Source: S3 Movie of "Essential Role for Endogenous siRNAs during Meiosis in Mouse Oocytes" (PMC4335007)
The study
The authors made mice whose oocytes carry a catalytically inactive form of AGO2 (Ago2ADH), the only mammalian Argonaute able to cut target mRNAs, and ask what this cutting activity, used by endogenous siRNAs, does in the oocyte.

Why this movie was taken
It is one of three live recordings of meiotic maturation; this one is an Ago2ADH oocyte (Ago2 fl/ADH with Zp3-Cre, so the floxed allele is deleted only in oocytes). Full-grown oocytes were injected with cRNAs for AURKA-EGFP (green, spindle poles) and H2B-mCherry (red, chromosomes), held in milrinone to block germinal vesicle breakdown, then moved to milrinone-free medium to mature. Single panel, confocal time-lapse, one image about every 18 min for about 16 h; the printed clock runs from 00:00 to 16:20, read as h:min. The companion figure uses maximum projections of z series; this is not stated separately for this movie. No scale bar is given.

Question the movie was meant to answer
How do the chromosomes and spindle poles behave over time during maturation in an oocyte with catalytically inactive AGO2?

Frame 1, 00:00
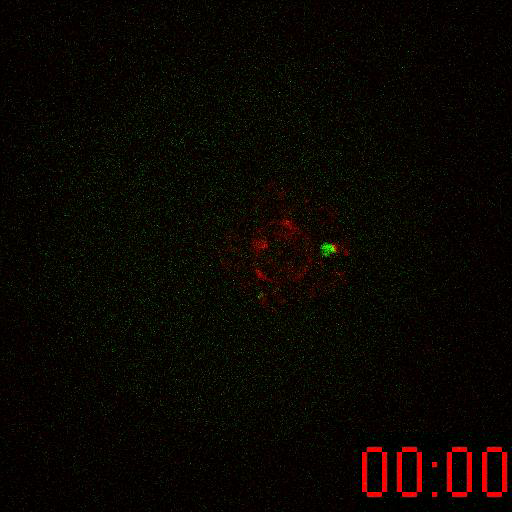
The oocyte is still arrested in prophase I with its nucleus, the germinal vesicle, apparently intact. H2B-mCherry outlines a ring with brighter clumps, most likely chromatin wrapped around the nucleolus, the configuration typical of full-grown, transcriptionally quiet oocytes. Fainter chromatin reaches outward, probably to the nuclear envelope, which is unlabelled. AURKA-EGFP is concentrated in one large focus at the nuclear periphery, with a much weaker one elsewhere on the rim. These are probably microtubule-organizing centres (MTOCs), which replace centrosomes because mouse oocytes lack centrioles.

Milrinone maintains this arrest by blocking PDE3A, which keeps cAMP high and CDK1 inactive. In normal oocytes, its removal lets CDK1 dissolve the envelope and condense the chromosomes. MTOCs then fragment and are sorted into two poles, and the bipolar spindle moves to the cortex, where homologues separate and a small polar body is expelled.

With transcription largely silent, the oocyte runs this programme on stored mRNA. Endogenous siRNAs normally guide AGO2 to cut matching transcripts; here AGO2 cannot cut, so misregulated messages could disturb spindle building or chromosome alignment. The frame shows no obvious defect yet, and a single oocyte without a control in view cannot establish what is normal.

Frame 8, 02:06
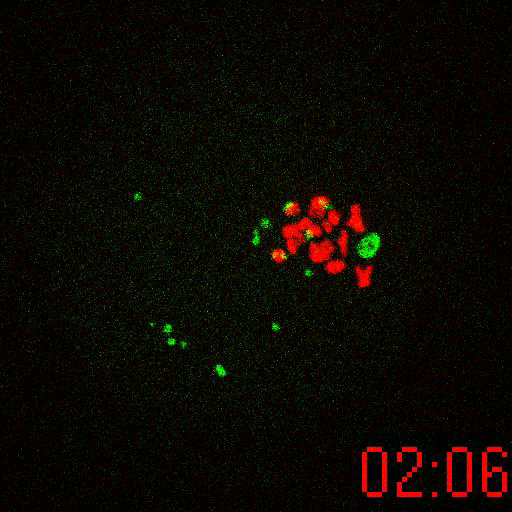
The oocyte has resumed meiosis. Its nucleolar chromatin ring distorts by 00:36, and by 01:12 the chromatin has condensed into thick, bright bodies that then separate into individual, probably paired, chromosomes (bivalents). Diffuse AURKA-EGFP, about as bright over the chromatin as around it at 00:00, is roughly a third brighter there by 00:54, so the germinal vesicle probably broke down around that time, though its unlabelled envelope makes this an inference. CDK1 activation therefore seems to work without AGO2 cutting.

The poles look less evenly prepared. The large AURKA-EGFP body, lost from view at 00:36 probably because it left the imaged depth, reappears enlarged and stays undivided beside the chromosomes. Smaller foci gather mainly around the other side, while several remain far out in the cytoplasm, some clustering by 02:06. These are probably cytoplasmic MTOCs recruiting the kinase, rather than fragments of the large body.

In normal oocytes, PLK1, dynein and KIF11 break up large MTOCs for sorting (PMC4501430). The intact body is not a clear delay: in the companion control oocyte, which carries the same reporter, large bodies are also undivided at 02:06. That control, however, has three of them spaced around its chromosomes, whereas here one holds most of the material. Neither a bipolar array nor chromosome alignment is evident yet.

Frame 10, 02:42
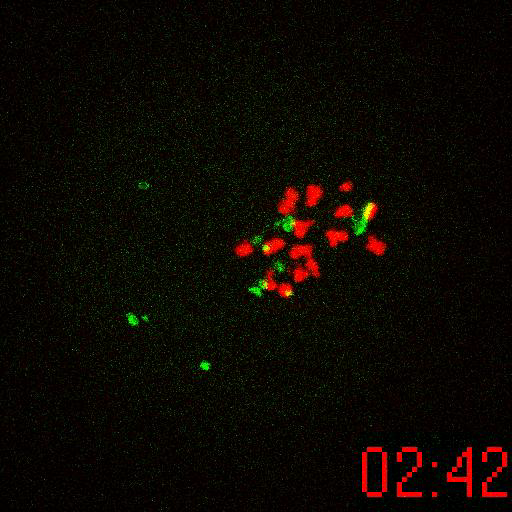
The oocyte is probably beginning to build its spindle, with microtubule forces now reshaping both the MTOCs and the chromosome mass. The large AURKA-EGFP body narrows from an oval to a bar by 02:24, then becomes a thinner, frayed strip by 02:42. KIF11 sliding antiparallel microtubules could stretch it this way, as it does in normal oocytes after envelope breakdown (PMC4501430), although a disc turning edge-on would look similar. The large bodies of the companion control fray at about the same clock time, so this step looks normally timed.

The bivalents spread apart steadily from 02:06, over a length about a third greater by 02:42, probably as the unlabelled microtubule mass expands and pushes them outward. Most now lie between the strip and a scattered set of foci opposite, a hint of two sides. Yet some chromosomes flank the strip, and the opposing foci have not joined into one pole, so neither bipolarity nor alignment is established.

In the cytoplasm, most of the clustered foci appear to have merged into one larger body. It and the other distant foci remain outside the forming spindle.

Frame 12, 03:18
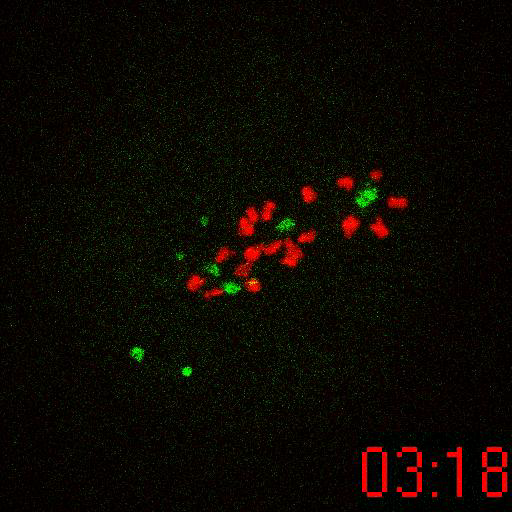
The oocyte is stretching its chromosome mass along one axis, probably because sliding motors such as KIF11 or HSET are pushing microtubules apart and elongating the spindle. From 02:42 to 03:18 the bivalents steadily spread over a length about 55% greater, nearly two-thirds of the oocyte's diameter, with most now strung out on the side opposite the large AURKA-EGFP body.

That body has become compact again, so the earlier strip was more likely a change in its orientation or a temporary deformation than progressive fragmentation. Around five bivalents surround it, separated from the main group. They may be attached to its microtubules, or pushed away from it by polar ejection forces.

The opposite pole remains unfocused: two foci lie near the far end, while another sits among the chromosomes. One faint distant focus appears to approach the spindle, perhaps carried by dynein, but two bright cytoplasmic MTOCs remain outside. No metaphase plate has formed, which is not unusual about two hours after presumed envelope breakdown. The stretching is: at the same clock time the companion control keeps its bivalents in a rounded ball little more than half as long. The first departure from control is therefore an early, over-extended array.

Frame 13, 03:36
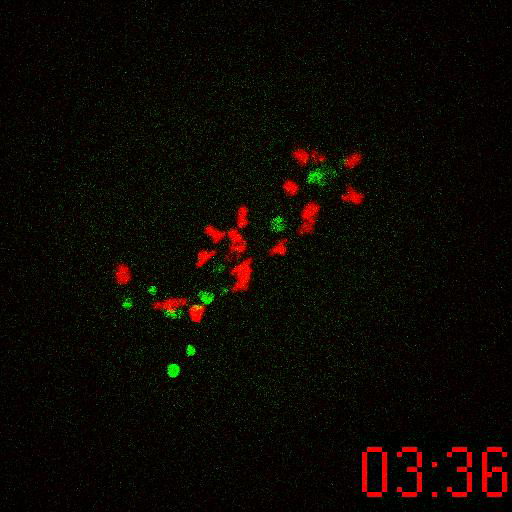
The oocyte is still stretching its spindle rather than gathering chromosomes to an equator. The bivalents now spread over a length about a sixth greater, partly because one lies beyond the small foci at the far end, so the array spans roughly three-quarters of the oocyte's diameter; the companion control's chromosome ball spans just over a third at this time. The array has also tilted, so some apparent movement is rotation. Several bivalents form a loose central group, but others ring the large AURKA-EGFP body or lie among the opposite MTOCs, so there is no plate. In other work, excess sliding by HSET gives similarly long early spindles with chromosomes scattered from pole to pole (PMC5797964); whether HSET or KIF11 is misregulated here is unknown.

The far end is becoming richer in MTOCs. Two small foci now lie beside its outermost chromosomes, and the two bright cytoplasmic ones are closer to each other and to the spindle. Dynein may be carrying them in along microtubules, although the elongating spindle is also reaching toward them. They remain separate, so a focused pole is still missing.

The large body looks dimmer and more diffuse, with a faint extension. That could be loosening, but a shift in depth would look similar.

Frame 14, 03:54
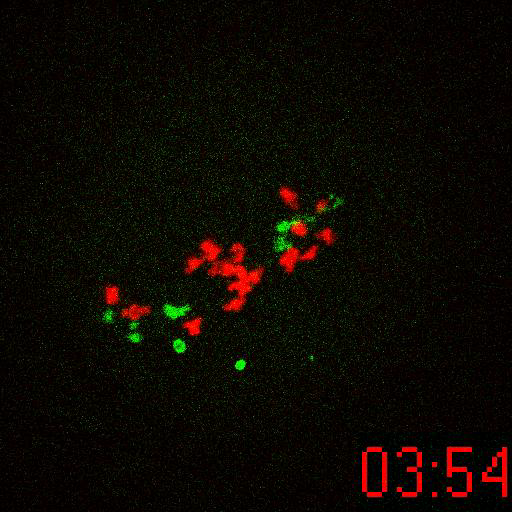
The oocyte is starting to gather chromosomes toward a spindle equator, while its largest MTOC comes apart. About half of the bivalents have drawn together into an irregular band lying roughly across the long axis, probably because more kinetochores are capturing microtubules and motors are moving the chromosomes inward. Congression is only partial: five or six bivalents remain among the MTOCs on one side and three near the opposite ones. The array is also about a tenth shorter, so elongation has paused, unless the spindle has tilted in depth.

The large AURKA-EGFP body is replaced by a thin strand, a faint outer patch and two compact foci, one perhaps already there at 03:36. This revives fragmentation, which I discounted at 03:18, and fits stretching by KIF11.

At the opposite end, an elongated cluster suggests that foci are merging. One bright cytoplasmic MTOC now lies beside it, but another remains outside, so neither pole is focused.

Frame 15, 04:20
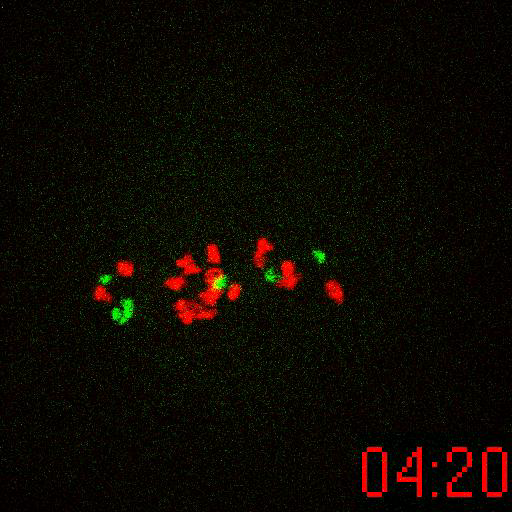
The oocyte is consolidating one end of its spindle, while the MTOC material at the other end disperses along the axis. At the end that was gathering foci, AURKA-EGFP now forms a thick curved cluster plus one small focus. The bright cytoplasmic MTOCs are gone from their old sites, so they have probably been captured, although they may have left the imaged depth.

Opposite, AURKA-EGFP is reduced to two well-separated foci. This fits fragmentation of the large body, but one of them may instead be the focus that has sat among the chromosomes beside it since 02:42, so this pole probably has a mixed origin. A further focus overlaps the central chromosomes. It may be a fragment that KIF11 is sorting toward the other pole, or a captured cytoplasmic MTOC lying above or below them.

Congression has barely advanced. The central bivalents are more separate, forming a loose cluster around that focus rather than a tighter band, and several still lie near either end. The array has swung in the cell with little change in length, so it has not shortened further. A bipolar layout is emerging, but without a metaphase plate.

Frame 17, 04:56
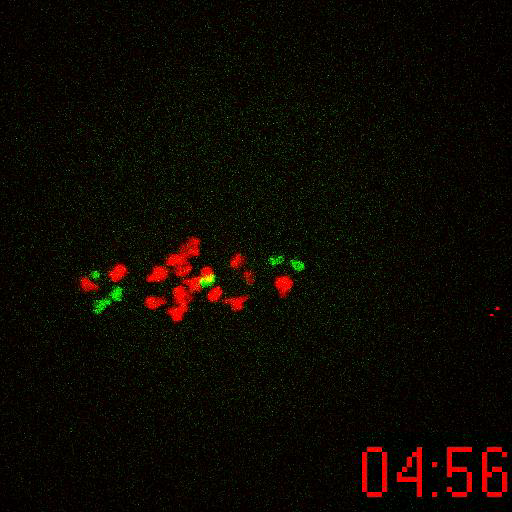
The oocyte is now drawing its second pole together and pulling the chromosomes on that side toward the equator. The two foci left from the large AURKA-EGFP body, widely separated before, now sit side by side at the spindle end. Most of this regrouping happened by 04:38, when the inner focus moved poleward past the bivalents beside it. This fits KIF11 sorting with clustering by dynein or HSET, so the earlier dispersal looks like a step in sorting rather than loss of the pole.

Those bivalents have joined the edge of the central group, and the outermost no longer lies beyond the foci. The chromosome array has shortened by about 15%, mostly through this congression, since pole spacing changed less.

Correction is uneven. Two bivalents remain beside the other pole, whose AURKA-EGFP cluster has loosened into two lobes plus the small focus. The focus among the central chromosomes has not moved poleward, so it may be trapped there. There is still no metaphase plate.

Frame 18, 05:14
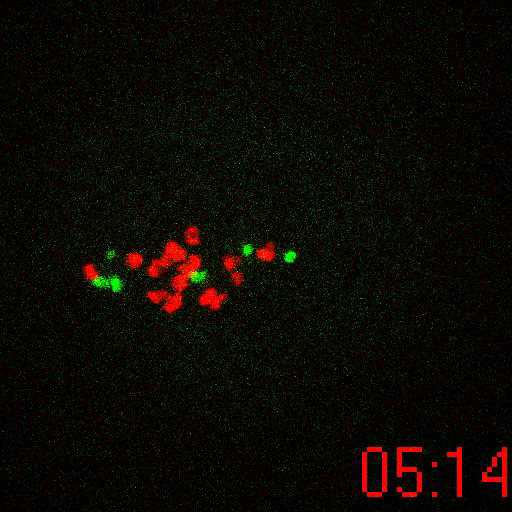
The oocyte is still moving chromosomes toward the equator, but it has not held together the pole it had just gathered. The two AURKA-EGFP foci left from the large body have roughly doubled their separation: the outer one stays at the spindle end while the inner one moves toward the chromosomes. The regrouping I described at 04:56 was therefore temporary, so clustering by dynein or HSET is probably not yet strong enough to hold these foci together. The polar bivalent on that side, previously beside the foci, now lies between them; attachment to either could explain this.

At the other end, the two main lobes draw closer, while the small focus dims and shifts inward, perhaps partly through a change in depth. One of the two bivalents there moves clearly toward the central group; the outermost remains beside the MTOCs. The chromosome array shortens by about a tenth with little change in overall pole spacing, again favouring congression. The focus among the central chromosomes stays there, and those bivalents remain a broad cluster rather than a plate.

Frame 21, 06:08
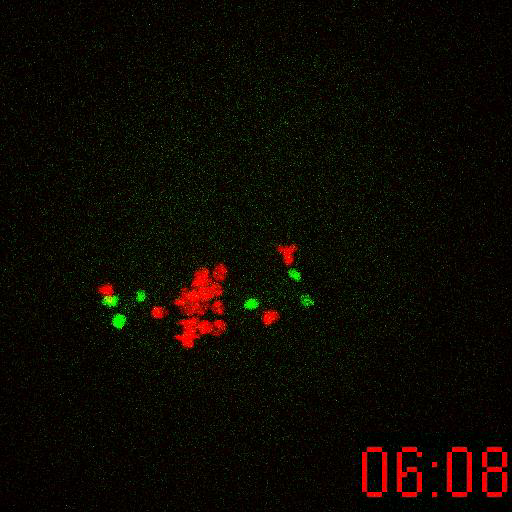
The oocyte is forming its first plate-like chromosome band, while several bivalents remain unaligned. The loose central cluster closes steadily into a dense band across the spindle, about a third narrower along the axis than at 05:14. Since the poles move no closer, this is genuine congression, probably reflecting more bivalents attached to both poles.

The focus among the chromosomes was not trapped, as I guessed at 04:56. By 05:32 a focus stands outside the cluster, then moves toward the pole left by the large body. KIF11 could be sorting it that way, but this argues against my 04:20 idea that it was heading to the opposite pole. Neither pole is compact: each has three separate foci.

One bivalent stays at each pole, and two others lie off the band. The one between the large body's fragments has moved outward beside a focus, so it is probably attached mainly to that pole. These stragglers would normally help sustain checkpoint signalling, although that is not visible here.

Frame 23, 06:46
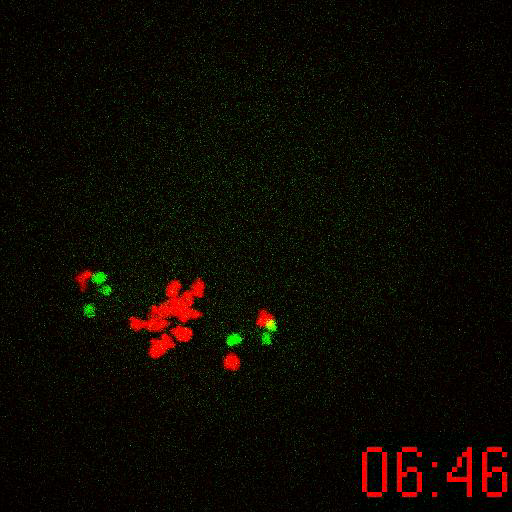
The oocyte is now tightening both spindle poles and carrying the spindle toward the cortex, while chromosome alignment advances by only one bivalent. At the pole with a single stranded bivalent, the inner AURKA-EGFP focus moves poleward to join an outer one, halving their separation. At the opposite pole, the two outer foci also halve their spacing, mainly after 06:28, though the third stays nearer the chromosomes. Dynein or HSET clustering may be gaining strength, but earlier regrouping reversed, so this may not last.

One off-band bivalent has joined the edge of the central band, where it still protrudes. The other three remain misaligned. One polar bivalent moves with its focus, suggesting that it is tethered there; the third straggler shifts sideways without approaching the equator. The band itself does not narrow further and has gaps, so the plate is not maturing steadily.

Average pole spacing barely changes, while the whole spindle swings by about 20 degrees. Faint cytoplasmic AURKA-EGFP outlines the oocyte, which stays in place while the chromosomes move from a little under half to about six-tenths of the way from its centre to its edge. This is therefore real displacement within the cell, probably the actin-driven migration known from normal oocytes, and it proceeds despite the misalignment.

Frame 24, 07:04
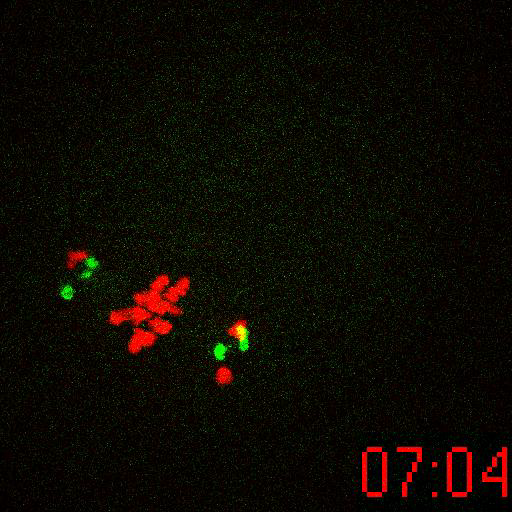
The oocyte is still in prometaphase, with its spindle length maintained but none of the three clear stragglers reaching the equator. Near the pole with two stragglers, the outer AURKA-EGFP foci form a nearly continuous strand and the inner focus comes about a quarter closer to them, which fits clustering by dynein or HSET. The lateral bivalent there moves farther from the chromosome band while staying about equally close to that inner focus. It is probably attached mainly to that pole, so tightening the pole carries it along. The other two stragglers also stay beside their foci.

The opposite pole has not tightened further. The band still has gaps and a protruding bivalent, so alignment has not improved either. At this time the companion control has no plate yet, but all its bivalents lie between poles only about half as far apart. The long spindle with bivalents stranded at its ends is therefore abnormal by comparison, beyond a simple delay.

The whole spindle tilts slightly and shifts mostly along its axis within a stationary oocyte, while its distance from the centre hardly changes. It is sliding along beneath the cortex, unless the oocyte itself is rotating.

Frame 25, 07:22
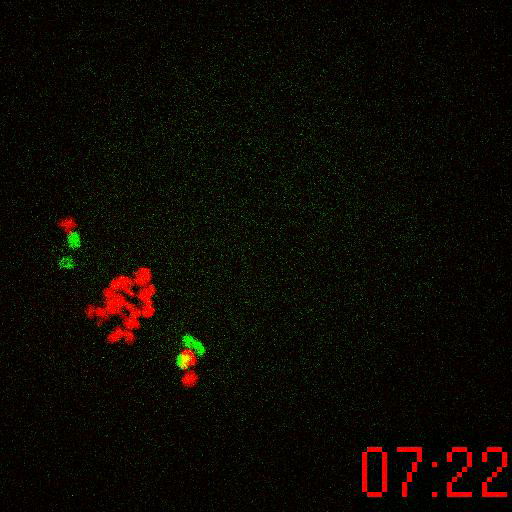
The oocyte is focusing both spindle poles further and moving the spindle nearer the cortex, yet it still gains no aligned chromosomes. At the pole with one straggler, two of the three AURKA-EGFP foci have apparently merged, and the third lies about a quarter closer. At the other pole, the strand and inner focus close their gap by about a third. Clustering by dynein or HSET is probably starting to hold, as this continues the trend since 06:46.

All three stragglers remain at the poles. The two sharing a pole now lie much closer together, and one that overlapped the strand overlaps the inner focus instead. Pole tightening could draw them together, but the spindle rolling about its long axis would look similar.

The central group is more compact but rounder and still gapped, not a flatter plate. The whole spindle swings about another 20 degrees, and its chromosomes reach nearly three-quarters of the way from the oocyte's centre to its edge, so migration continues. The spindle now lies almost parallel to the cortex. Normal spindles usually migrate one pole first and are mostly perpendicular at anaphase, although parallel ones also occur (PMC6168559), so the orientation alone is not proof of a defect. Slightly shorter pole spacing may reflect tilt in depth.

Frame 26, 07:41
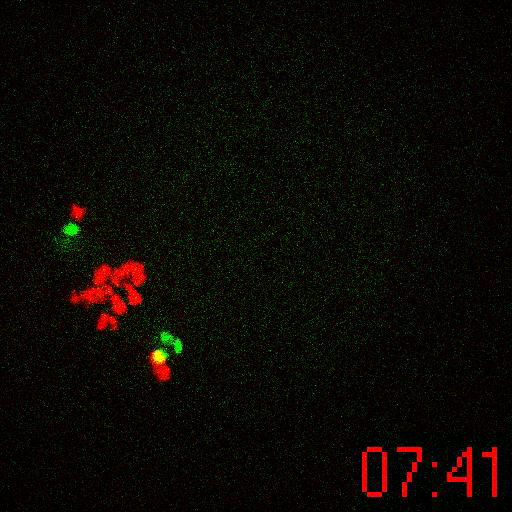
The oocyte still holds a bipolar spindle, but no straggler reaches the equator and the chromosome band does not flatten. Its thickness along the spindle hardly changes, yet gaps widen between its bivalents, and the pair at one edge now stands apart. Some bivalents appear as short rods lying roughly along the spindle axis, as they would if their homologues were pulled toward opposite poles. They may therefore be bioriented without being level with one another.

Pole focusing has become uneven, which tempers my 07:22 reading that clustering is holding. At the pole with one straggler, the AURKA-EGFP foci close their gap by about a third, but the inner one is faint and diffuse. It may be losing kinase or leaving the imaged depth. At the other pole, the strand resolves into two lobes that come no closer to the inner focus, although its two stragglers now touch. All three stragglers keep close to their foci, supporting attachment mainly to one pole.

The spindle turns slightly and shifts mostly along its axis, keeping its distance from the oocyte's centre. Migration toward the cortex has therefore paused, and the remaining movement is sliding along the cortex or slow rotation of the oocyte.

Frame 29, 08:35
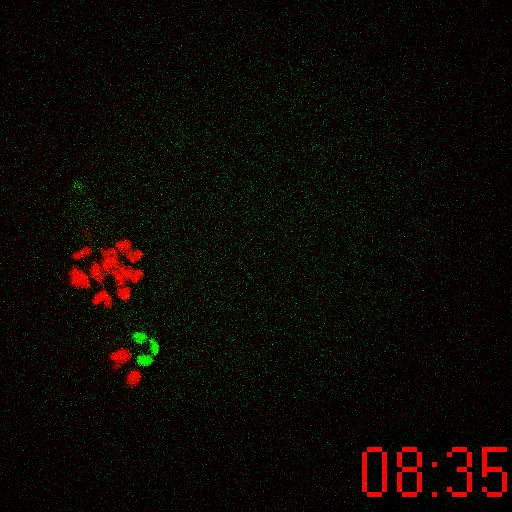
The oocyte remains in prometaphase: its spindle seems to lengthen, but its chromosomes still form no flat plate and no sister sets separate. Pole spacing grows by nearly a fifth, mostly between 07:58 and 08:17 and mainly on the side with one straggler. KIF11 sliding could drive this, although a spindle turning flatter to the imaging plane would also look longer.

That straggler vanishes by 07:58. It may have joined the central group, but it more likely left the imaged depth, because AURKA-EGFP at the same pole is almost gone by 08:35, and a faint chromosome signal lies between pole and group. Real loss of kinase from this pole remains possible.

The central bivalents separate into a rounder, looser cluster, a shape a tilted plate could also give. At the opposite pole, two AURKA-EGFP foci appear to merge at 07:58, then three distinct foci form an arc again. Clustering is therefore still not holding. Both stragglers there move apart but stay beside the foci, so misalignment clearly persists.

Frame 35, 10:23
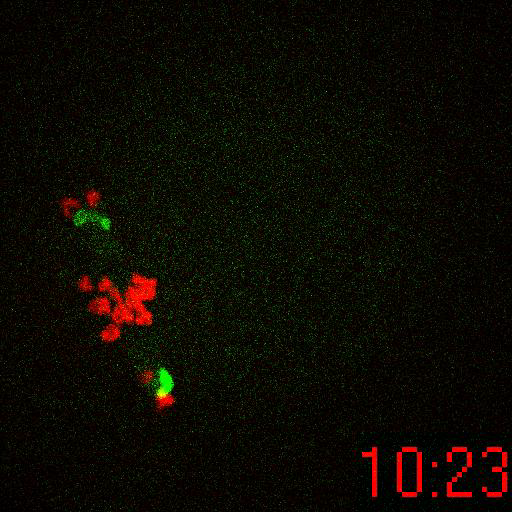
The oocyte still holds its chromosomes in a bipolar but unaligned spindle, with no anaphase about nine hours after presumed envelope breakdown. The companion control has every bivalent gathered between its poles at this time and is segregating homologues in its next frame, at 10:38. The stragglers here probably keep the spindle checkpoint active, restraining APC/C, since even one bivalent can sustain it in bisected mouse oocytes (PMC3220673), though reduced APC/C activity could look similar.

AURKA-EGFP returns at the faded pole by 08:53, so that dimming was probably a depth effect rather than kinase loss. Two H2B-mCherry bodies lie by this pole from 09:11, mostly on its outer side, making the straggler's alignment at 07:58 unlikely. The second may have been hidden in depth, or come from the central group. Two bodies also persist at the opposite pole, consistent with attachment mainly to their nearest poles.

There, the arc of foci fuses into one compact body by 09:47 and stays compact, so clustering now holds, while the other pole remains broad. The central bivalents briefly form a flatter band at 10:05, the thinnest so far, then loosen again. After 09:47 the spindle shifts largely along its axis while remaining near the cortex, so it slides parallel to the surface or the oocyte rotates.

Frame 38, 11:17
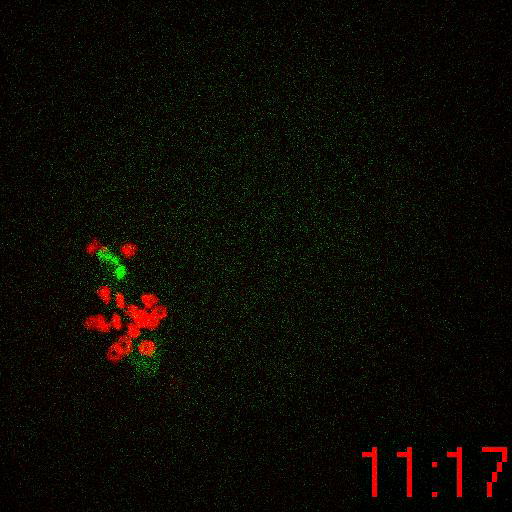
The oocyte remains in prometaphase about ten hours after presumed envelope breakdown: its bivalents form no plate and no sets separate. The spindle probably tips in depth. The broad pole comes about a third closer to the chromosome group, which spreads along the axis instead of flattening, and several bivalents now look ring-like, perhaps because they are seen from a new angle. Real spindle shortening remains possible.

At the opposite pole, the compact AURKA-EGFP body is replaced by a diffuse haze by 10:59. This may be weaker kinase on spindle microtubules, with the pole itself out of depth. Yet the outer straggler there stays bright at 10:59, now apart from the haze, before nearly disappearing by 11:17, so pole dispersal or kinase loss cannot be excluded. My statement that clustering now holds is therefore no longer secure. The fainter straggler there is lost by 10:59; whether it joined the group is unclear.

Both stragglers at the broad pole remain flanking its foci, so misalignment persists even if the others are only hidden.

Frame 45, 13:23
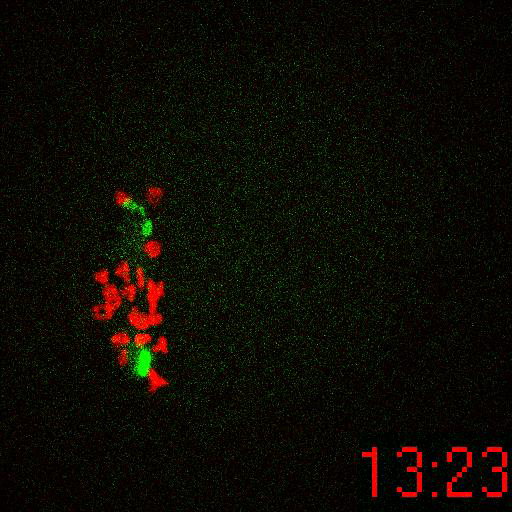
The oocyte is stretching its spindle and scattering chromosomes along it, without an orderly anaphase about twelve hours after presumed envelope breakdown. Pole spacing changes little until 12:11, then grows by about a third by 13:23. Some of this is probably the spindle levelling out, but growth continues after both poles are in view, so KIF11 sliding may contribute.

The hazy pole again shows a compact AURKA-EGFP body by 12:47, so the earlier haze was probably a depth effect and clustering there has likely held. The opposite pole thins into separated patches.

Four bivalents now flank the inner side of the compact pole and one lies beyond it, while another sits between the broad pole and the central group. Two still flank the broad pole. Some may only have become visible, but a gap opens beside the compact pole's group, as if attachments to one pole dominate. Bodies remain in the centre, the groups are unequal and their number does not clearly rise, arguing against homologue separation.

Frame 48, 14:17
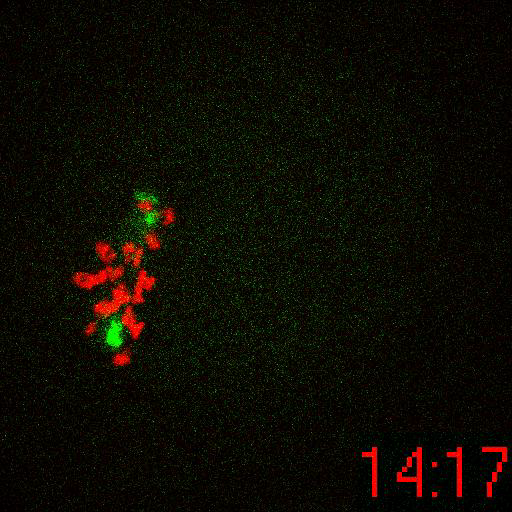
The oocyte has not sustained its spindle elongation or begun separating homologues. Pole spacing falls by up to about a fifth by 13:59, then partly rebounds, so the stretching I described at 13:23 was transient or partly a tilt effect. Outward sliding may be balanced by inward force or by microtubule loss at the poles; HSET is a poor candidate for the inward force, because raising it lengthens early mouse oocyte spindles (PMC5797964).

The gap beside the compact pole closes as some nearby bivalents approach the central group, which further argues against anaphase. The chromosome array shortens more than the pole spacing, so some inward movement is probably real, but the bivalents still form a broad, ragged cluster rather than a plate.

One bivalent remains beyond the compact pole. At the opposite pole, the outermost straggler ends up between the two AURKA-EGFP patches and another stays beside them, so persistent attachment mainly to one pole is still likely. That pole remains split, while the compact one holds together. The spindle swings about 15–20 degrees but stays beneath the same side of the cortex, and no polar body is visible.

